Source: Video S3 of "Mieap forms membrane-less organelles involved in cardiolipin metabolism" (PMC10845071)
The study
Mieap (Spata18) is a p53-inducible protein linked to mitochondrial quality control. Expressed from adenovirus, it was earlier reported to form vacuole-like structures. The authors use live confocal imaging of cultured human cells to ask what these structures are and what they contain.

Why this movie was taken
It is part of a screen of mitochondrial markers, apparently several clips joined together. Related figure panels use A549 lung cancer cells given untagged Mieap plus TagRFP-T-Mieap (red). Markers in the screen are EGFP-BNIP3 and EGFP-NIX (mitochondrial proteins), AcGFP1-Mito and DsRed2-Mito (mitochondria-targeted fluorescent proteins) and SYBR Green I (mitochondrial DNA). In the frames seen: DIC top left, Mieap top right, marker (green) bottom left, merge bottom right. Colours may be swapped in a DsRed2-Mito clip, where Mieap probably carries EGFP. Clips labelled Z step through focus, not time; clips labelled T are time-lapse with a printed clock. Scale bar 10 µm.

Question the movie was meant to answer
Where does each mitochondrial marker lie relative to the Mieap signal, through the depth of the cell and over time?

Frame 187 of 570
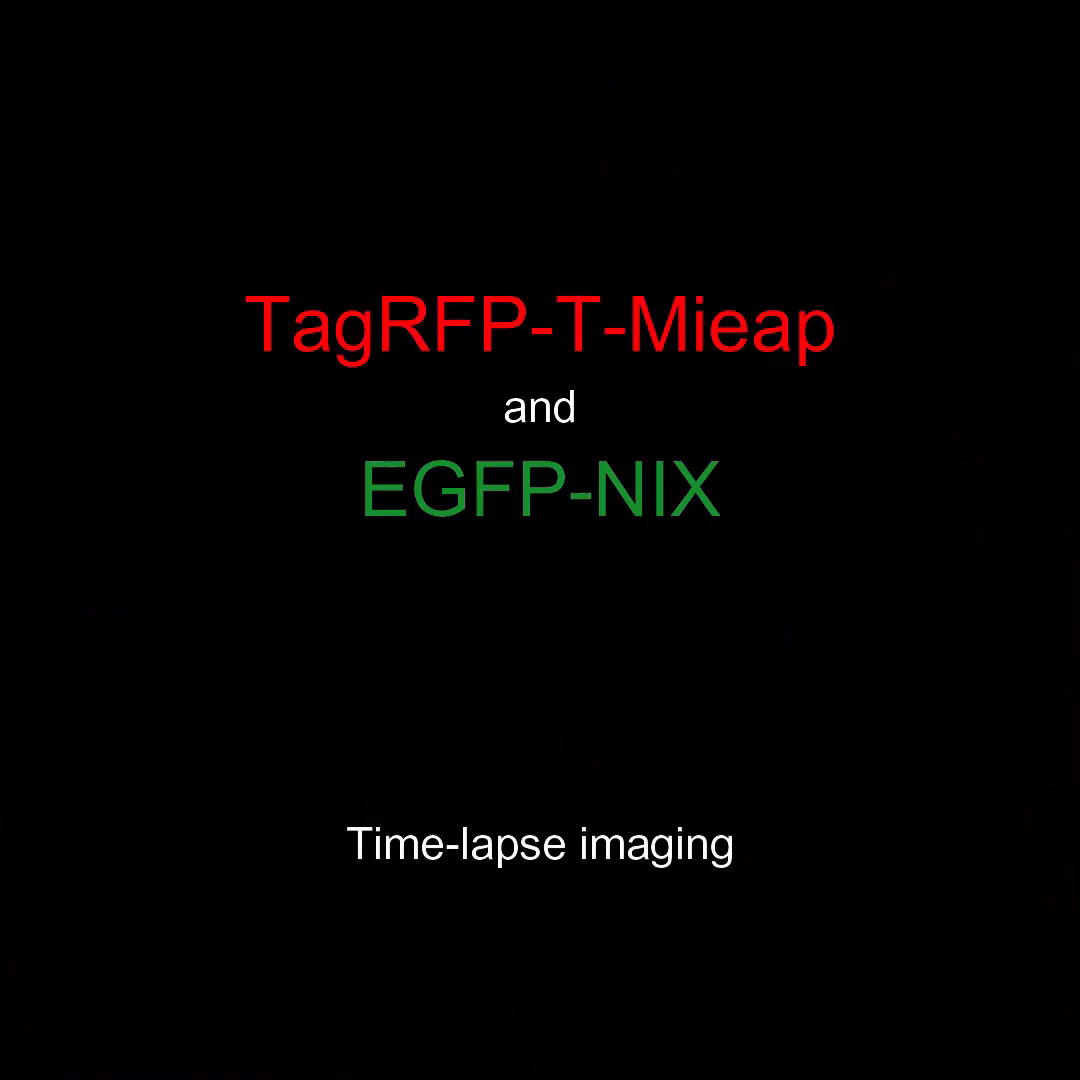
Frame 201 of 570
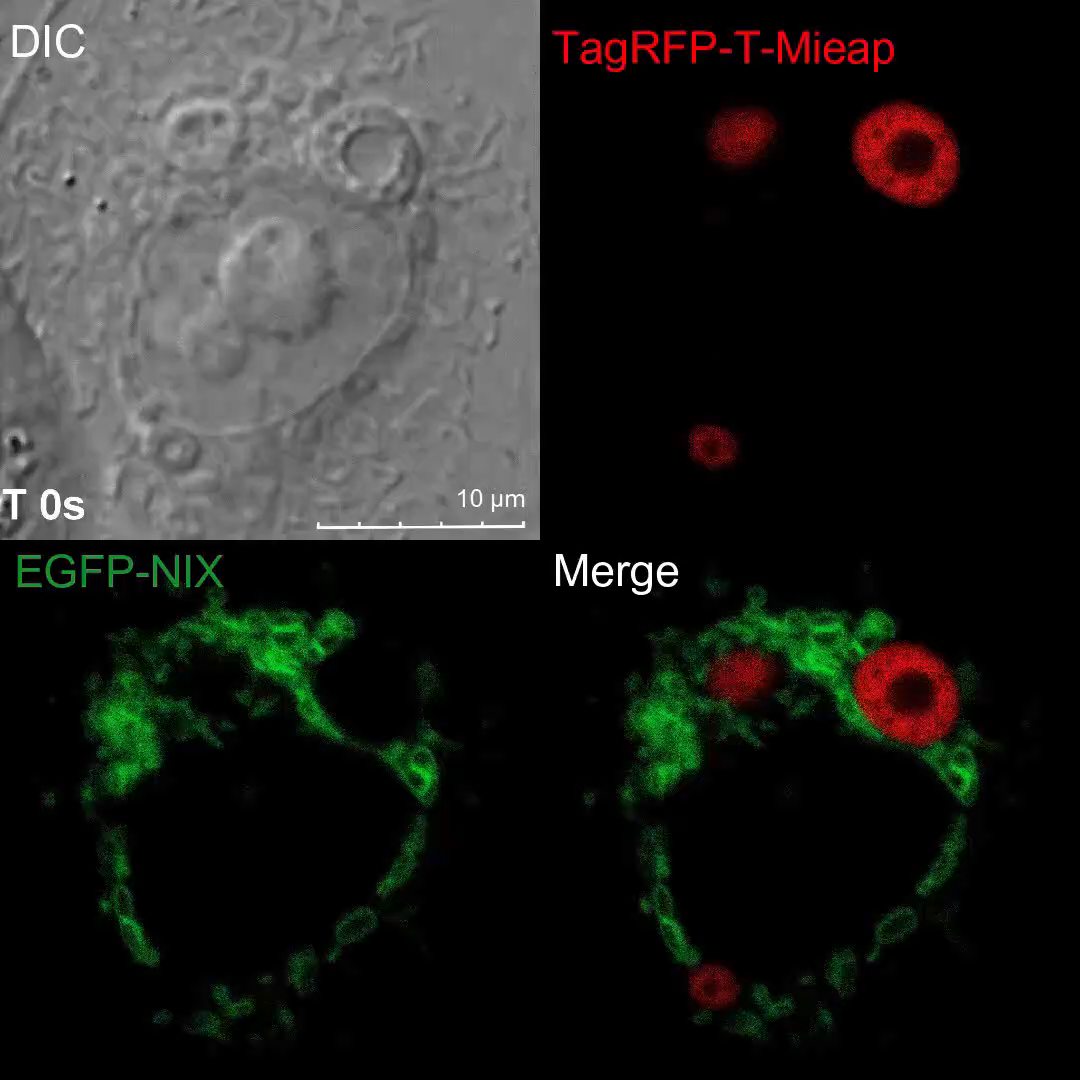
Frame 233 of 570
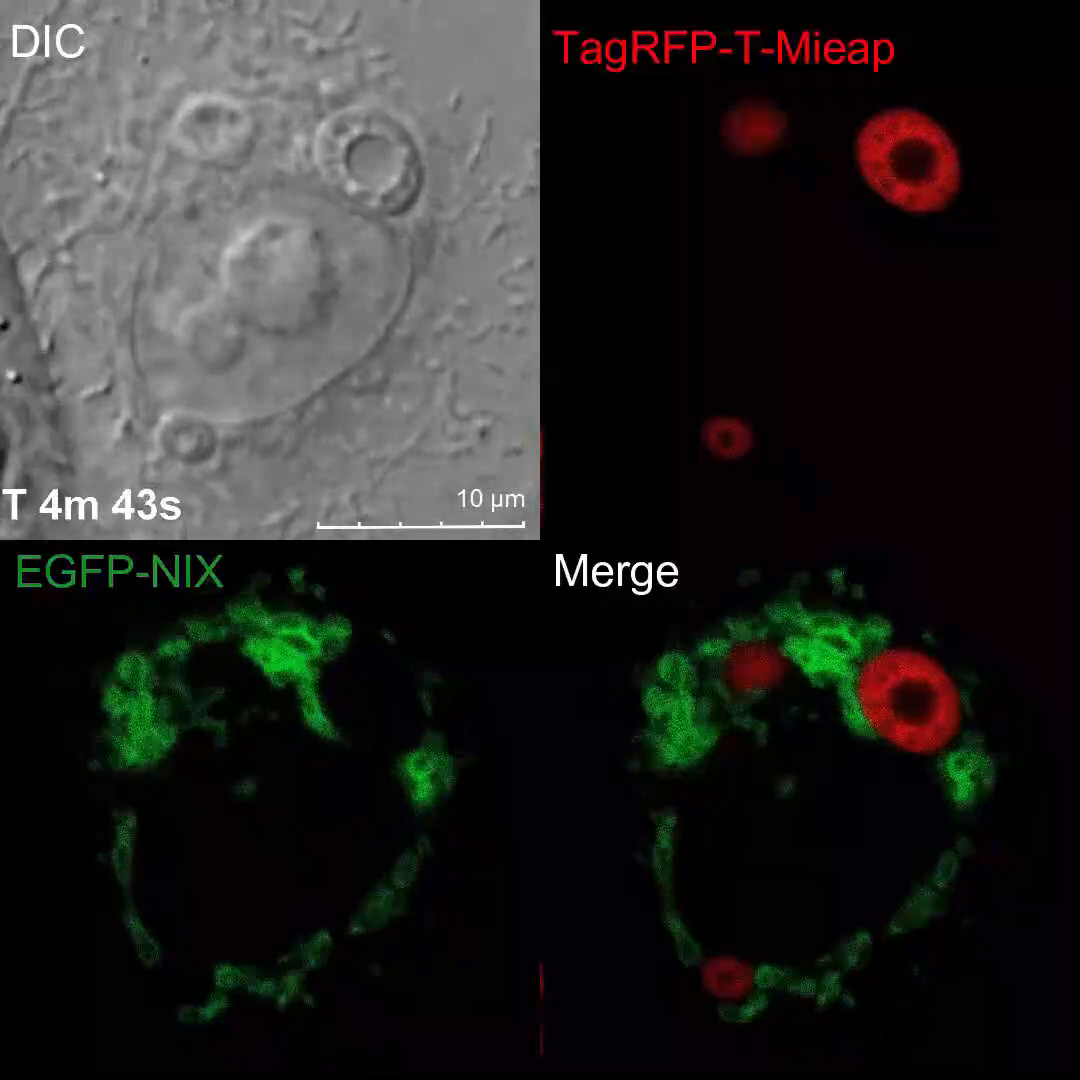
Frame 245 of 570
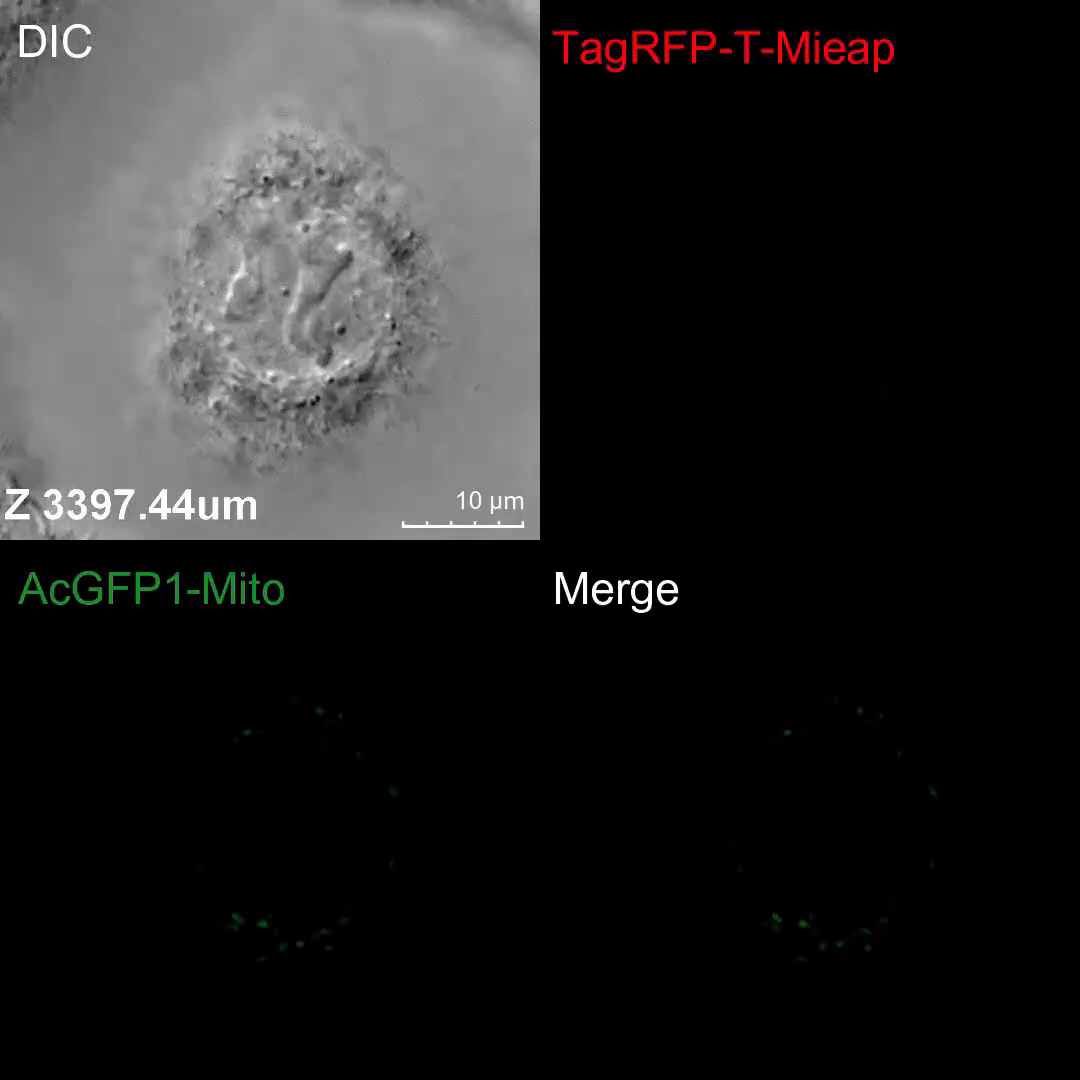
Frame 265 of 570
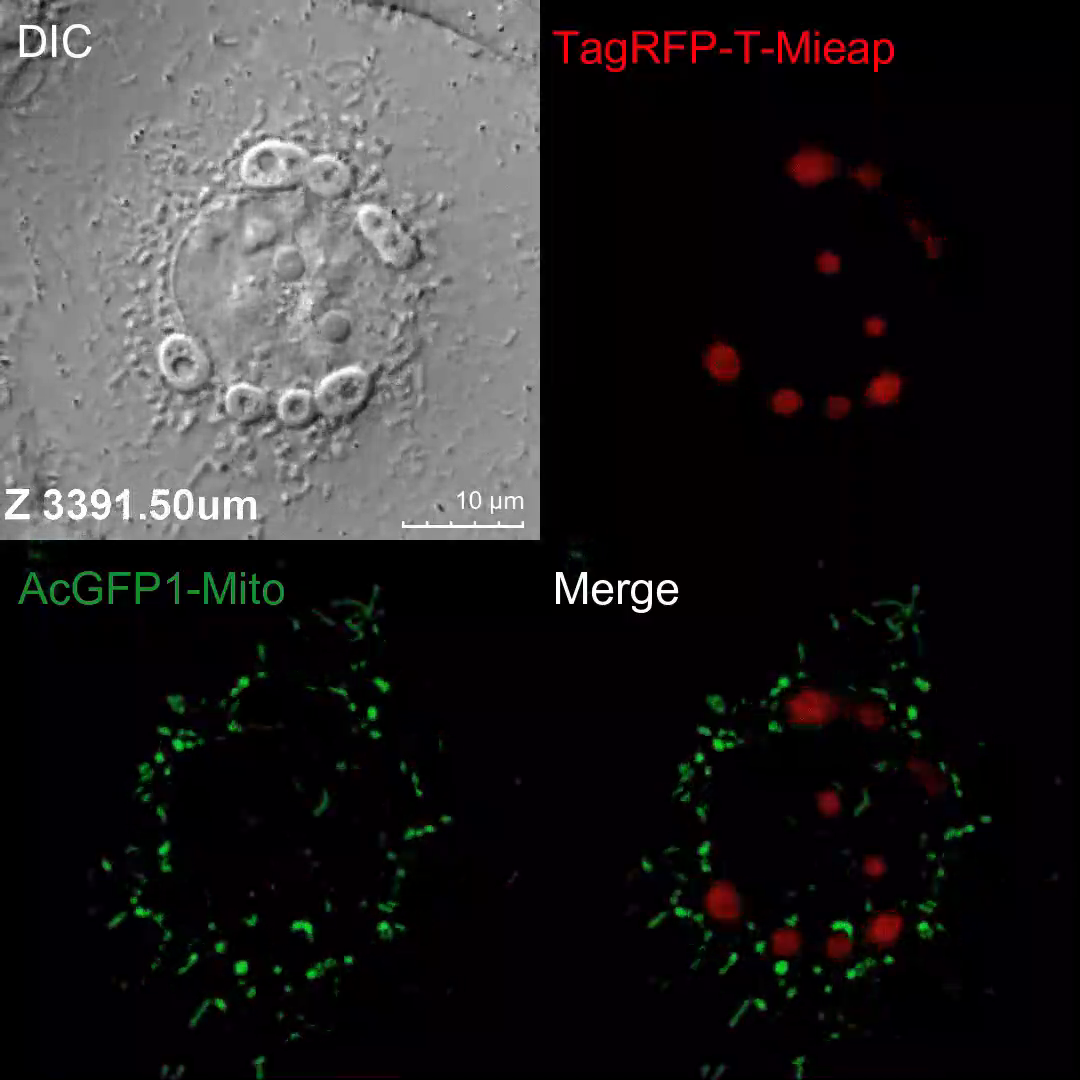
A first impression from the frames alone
Elongated bodies carry pockets in tandem, as if pocket number recorded past fusions. Seen: most bodies in this cell are round with one pocket, while some elongated ones hold two (perhaps three in DIC) in a row along the long axis, and two bodies share a narrow waist. Seen elsewhere: closely spaced pockets do not merge over 9 min 26 s in the BNIP3 cell. Inference: if each small body begins with one core and outer Mieap phases fuse faster than the cores, an elongated two-pocket body is a recent fusion and a large multi-pocket body is the product of several. This would explain why the biggest bodies have the most pockets without new pockets nucleating. Alternatives are moulding along the nucleus or independent pocket formation.

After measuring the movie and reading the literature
Mieap droplets can fuse before their pockets do
In the one filmed fusion of two Mieap droplets, the outer material merged over about an hour while the main inner pockets stayed apart, which makes an elongated droplet with two pockets a plausible recent fusion but does not show that pocket number counts past fusions.

What cannot be tested comes first: this cell was filmed through depth and for only 3 minutes, so no fusion is seen in it, and no movie opened follows droplets from formation while counting pockets.

The picture itself is real. Mieap made in excess forms droplets with Mieap-poor pockets. In one cell, 3 of 7 peripheral droplets are elongated with two pockets in a row and 3 of 7 are small, rounded and one-pocketed; the last has one large and one minor pocket. Pockets persist through consecutive slices and nothing is saturated. The most elongated droplet has a slight waist and 1.9 times the volume of two small neighbours, but only 1.4 times a third.

The proposed mechanism is visible in one event in Video S1. Two droplets join; their outline relaxes from aspect ratio 2.0 to 1.20-1.25 by 60-70 minutes, while the four main pockets can be followed apart to 73.5 minutes. Faint pockets do not give a clean sum: 3+1 before contact, 7-9 soon after, 3-4 late as focus shifts. So the outer phase can relax before the main pockets merge. That makes a half-relaxed fusion the likeliest origin of the tandem droplet, about 60%, by inference from a still. Moulding along the nucleus is the main rival.

The larger claim, that pocket number records fusions from one-core droplets, is neither shown nor excluded (about 20%). Against it, a Video S1 droplet not seen to fuse carries 4-5 pockets for about 36 minutes, and electron micrographs show several tiny pockets in each of two small joined lobes. For it, the smaller partner shows one pocket before contact, and 19 of 23 small near-round droplets show none or one; the 4 exceptions all come from clips with an added enzyme that enters the pockets. The rise of pocket number with size (Spearman 0.79) fits either view. My test against elongation is withdrawn, since its counter missed the tandem droplet.

The paper reports fusion, oval shapes and two phases and shows them in Fig S1 and Video S1. The passages read do not describe pocket fate. Vacuoles that arise without fusion are known in DNA droplets. This is a new case of a known kind.

One leftover: a Mieap-bright band forms at the Video S1 junction, 9-11% above its flanks to about 46 minutes against 3-4% in controls, then only marginally above. An unmasked version failed. It is one event with untested cause.

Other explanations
1) Moulding along the nucleus with independent pockets: about 25% for the tandem body. For: axis follows the nuclear edge; multi-pocket bodies exist without a seen fusion. Against: waist; near-round bodies lie on the same edge. 2) Two bodies only touching, blurred together: about 10% for the tandem body, whose red signal between the pockets stays high (about 170-195 in mid slices) and which is only slightly narrowed; not separable from fusion for the top pair, unmeasured for the bottom pair. Remaining 5%: a division or another cause not tested. 3) Strict one-core fusion count (population claim): about 20%, evidence both ways as above. 4) Pocket number set by size plus coarsening (population claim): pocket number rises with diameter (Spearman 0.79, 41 body records), which fusion counting also predicts, so it does not discriminate. 5) Focus artefact: rejected; both pockets persist through at least 5 consecutive slices.

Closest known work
Nearest, opened: PMC10845071 (source). Same: fusion, oval shapes and two phases reported and filmed. Left as new: only the description that four main pockets stay apart through one filmed fusion, and a possible bright band at the junction. PMC10275875 (opened at passages): inner vacuoles of DNA droplets appear, grow and burst through enzyme action, so pockets can arise without fusion; in vitro, enzyme-driven. PMC3022033 (opened at passages): earlier account of Mieap vacuoles; passages concern engulfment and lysosome fusion, not pocket fate. PMC8514506 (abstract only): fusion speed governed by shear relaxation. PMC12146704 (abstract only): nucleolus as nested phases. PMC5127388 could not be opened; recalled from memory, a lead only, and it may already cover outer-before-inner fusion in nucleoli.

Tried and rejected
Elongation test withdrawn: the partial correlation of pocket number with AR at fixed size (-0.18) is not evidence against the idea, because the counter scored the tandem body as zero pockets in the low-magnification clip (fails its positive control), joined bodies were excluded by solidity, and some bodies occur in two clips. Unmasked band test: control higher (1.17-1.27 against 1.11-1.16). Band in the tandem body: profile dominated by pockets. Pocket volume conservation: not testable, single plane with focus drift. Bottom-pair neck, DIC third pocket and BNIP3 stability: profile or crop misplaced, unmeasured.

